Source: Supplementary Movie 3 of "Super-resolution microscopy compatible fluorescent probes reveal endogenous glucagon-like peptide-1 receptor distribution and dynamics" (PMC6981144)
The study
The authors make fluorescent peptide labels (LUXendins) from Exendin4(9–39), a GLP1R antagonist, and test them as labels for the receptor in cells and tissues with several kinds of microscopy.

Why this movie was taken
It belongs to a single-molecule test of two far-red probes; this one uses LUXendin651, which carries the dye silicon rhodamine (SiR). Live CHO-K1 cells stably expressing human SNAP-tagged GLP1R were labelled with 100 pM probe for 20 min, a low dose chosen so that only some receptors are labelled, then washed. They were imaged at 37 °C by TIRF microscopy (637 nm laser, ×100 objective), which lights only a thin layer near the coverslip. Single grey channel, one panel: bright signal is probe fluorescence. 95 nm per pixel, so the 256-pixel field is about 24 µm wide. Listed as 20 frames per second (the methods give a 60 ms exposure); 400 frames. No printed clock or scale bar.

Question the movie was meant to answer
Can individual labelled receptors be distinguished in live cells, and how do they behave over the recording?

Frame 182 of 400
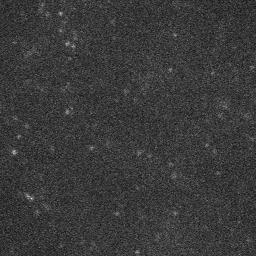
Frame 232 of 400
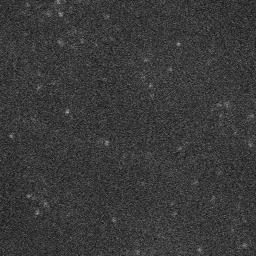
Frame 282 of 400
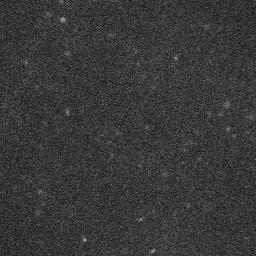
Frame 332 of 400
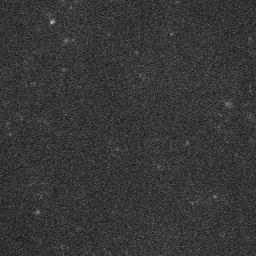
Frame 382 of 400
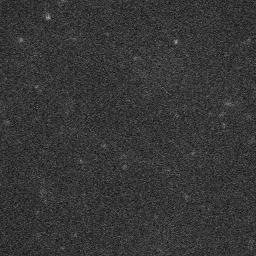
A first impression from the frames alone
One long-lived receptor label may be shuttling out and back along a narrow membrane corridor. Seen: in nearly every sheet frame from 149 to 382 one isolated compact spot lies in the same narrow strip. It moves down the strip until about frames 282 to 286, returns almost to its start by about frames 332 to 354, then turns down again and is gone by frame 388. By eye the path is roughly 2.5 to 3 µm long but only about 1 µm wide, over some 11 to 12 s. The notes described pieces of this path (the 2.3 µm run before frame 332, the 'captured' receptor before 382) as separate events; linked, they suggest one label retracing its path. Known: membrane proteins can be channelled by cortical actin or membrane folds. Inference: quasi-one-dimensional, confined diffusion, with what looked like directed travel being half of a return trip. Short isotropic random walks are often elongated too, and brief gaps or handovers between labels could fake the link.

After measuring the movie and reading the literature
A wandering receptor loops back, pausing twice
A single labelled hormone receptor was followed for about 13–16 seconds as it wandered down the cell membrane and back by a different route, stopping dead at two places; its path is no narrower than ordinary random wandering often gives, so no membrane corridor is needed.

Did one labelled GLP-1 receptor run out and back along a narrow membrane channel? The test that would settle it, a membrane or actin marker with several labels in the strip, cannot be run here. What can be measured, on one track in one cell, does not require a channel.

The receptor and the linkage are real. One spot is fitted in every frame from 120 to 387, with another close by only at frame 141. Movie 4 is the same recording with the authors' tracks drawn on, and their tracker makes the same single path. It goes down about 2.8 µm, back up and part-way down again in a strip 1.3 µm wide, and vanishes in one frame. A stationary spot rules out drift. The return lies 0.66–0.86 µm beside the outward path in mid-course: a loop, not a retrace.

Random walks with the same step lengths and pauses are as elongated 15% of the time, and 14% with blur and localisation error. Single steps are equally large in both directions and turns unbiased. Seven of the other 32 mobile tracks have lower elongation P values, and two reach 0.001 and 0.0025, so the test can find elongation. Against this, the spread and scaling along the long axis are high (P 0.01–0.08 by null and normalisation), and two runs have drift z of 3.7 and −3.1. Those windows were cut at turning points and the track was chosen by eye, so I give a corridor about 8%.

The stills hid two stops. In frames 149–175 and about 367–387 the spot held still to 44 and 22 nm at places 1.2 µm apart, tighter than any simulated free walker, whether D came from the mobile part or the whole track. With a null per track, 4 of 33 mobile tracks pass at both windows; 29 do not. I checked linkage frame by frame only for this one. Between stops D was about 0.13 µm²/s, near the 0.14 of the fast PTH1 receptor population. The cause of the stops is untested. Its signal rose by about 40% in the second stop, also unexplained.

The paper prints this track in Fig. 6a and reports receptors from immobile to directed, classing each by one whole-track fit; a related paper did so for SNAP-GLP-1R in CHO-K1. Temporary arrest is known in CHO-K1 for GPI-anchored proteins, and mixed free and confined stretches for the mu opioid receptor. The path is published and its shape is ordinary; only the pauses are unremarked.

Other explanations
1. Narrow corridor (actin or fold). For: the long-axis statistics above. Against: elongation P = 0.14–0.15, isotropic steps, open loop, one other label (frames 9–88) ranging in x from 160 to 182 across the strip edge, though before this track began. About 8%. 
2. Directed transport that reverses. For: drift z 3.7 and −3.1, scaling exponent 1.29. Against: windows were cut at turning points, which inflates z; straightness 0.29–0.53; unbiased turns. About 4%. 
3. Handover between labels. For: second spot near at frame 141, crowding before 119. Against: no missed frame 120–387, neighbours a median 33 px away, same link by an independent tracker. About 3% after frame 145; undecided before 119. 
4. Drift or tracking artefact: immobile spot did not move. Under 1%. 
For the arrests: clathrin pit, actin or protein binding, matrix or coverslip adhesion, all open. Earlier labels gave 3 tracks (4, 6, 11 detections) near site 1 and 1 track (3 detections) near site 2, too few to call either a fixed trap. The same label passed within 0.15 µm of site 2 at frames 219, 220 and 322 without stopping, which speaks against a trap that always captures.

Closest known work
Nearest: PMC6981144 (source, opened): prints this very track. Nearest independent: PMC6716783 (opened, passages): single SNAP-GLP-1R tracking in CHO-K1 by TIRF, same four mobility classes, with vehicle and agonists; high-affinity agonists lower D. Same receptor and cell line; SNAP-dye label and no antagonist label; passages read give per-trajectory classes, not pauses within a track. 
PMC6514008 (opened, passages): mu opioid receptors at rest show mobile and immobile tracks and confined and free portions inside mobile tracks; no single mobility state accounts for clathrin overlap. Closest GPCR precedent for pauses; quantum-dot label. 
PMC11615292 (opened, passages): class B PTH1R, fast population D = 0.14 µm²/s, alpha 0.92; free diffusion kept with an inverse agonist. Close to the mobile phase here (0.13); different receptor. 
PMC5691105 (opened, passages): prion protein and Thy1 alternate diffusion with temporary arrest (TALL) lasting a few seconds, in CHO-K1 and neurons; GPI-anchored proteins. 
PMC5057110 (opened, passages): cages lasting hundreds of ms to a few s for CD93, also in CHO. 
PMC5500227 (search abstract only): actin compartments. 
Left as new: only the time-resolved pauses within antagonist-labelled GLP1R tracks, in 4 of 33 tracks of one cell.

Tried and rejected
Corridor: elongation, width, step anisotropy, turning angles and 40-frame spread against two isotropic nulls; not supported overall, with the long-axis exceptions listed. Persistence: y lag-1 step correlation 0.24 (x 0.05); exposure blur alone can give up to about 0.25 (inference), but the x–y difference is unexplained; later y lags 4–8 stay at 0.08–0.14, untested for significance. Short-window arrest detector: flagged 17 of 33 mobile tracks but also 37% of 270-frame simulations, so discarded. Long windows with a null per track: 4 of 33 beyond all 500 simulations at both 18 and 27 frames, 6 of 33 at 27 frames alone. Second fluorophore at the end: median signal rose from 839 (mobile) to 1170 (frames 370–387; up to 1436), which speaks against a constant single emitter; but the loss was one step. Axial position or illumination could explain it; untested.

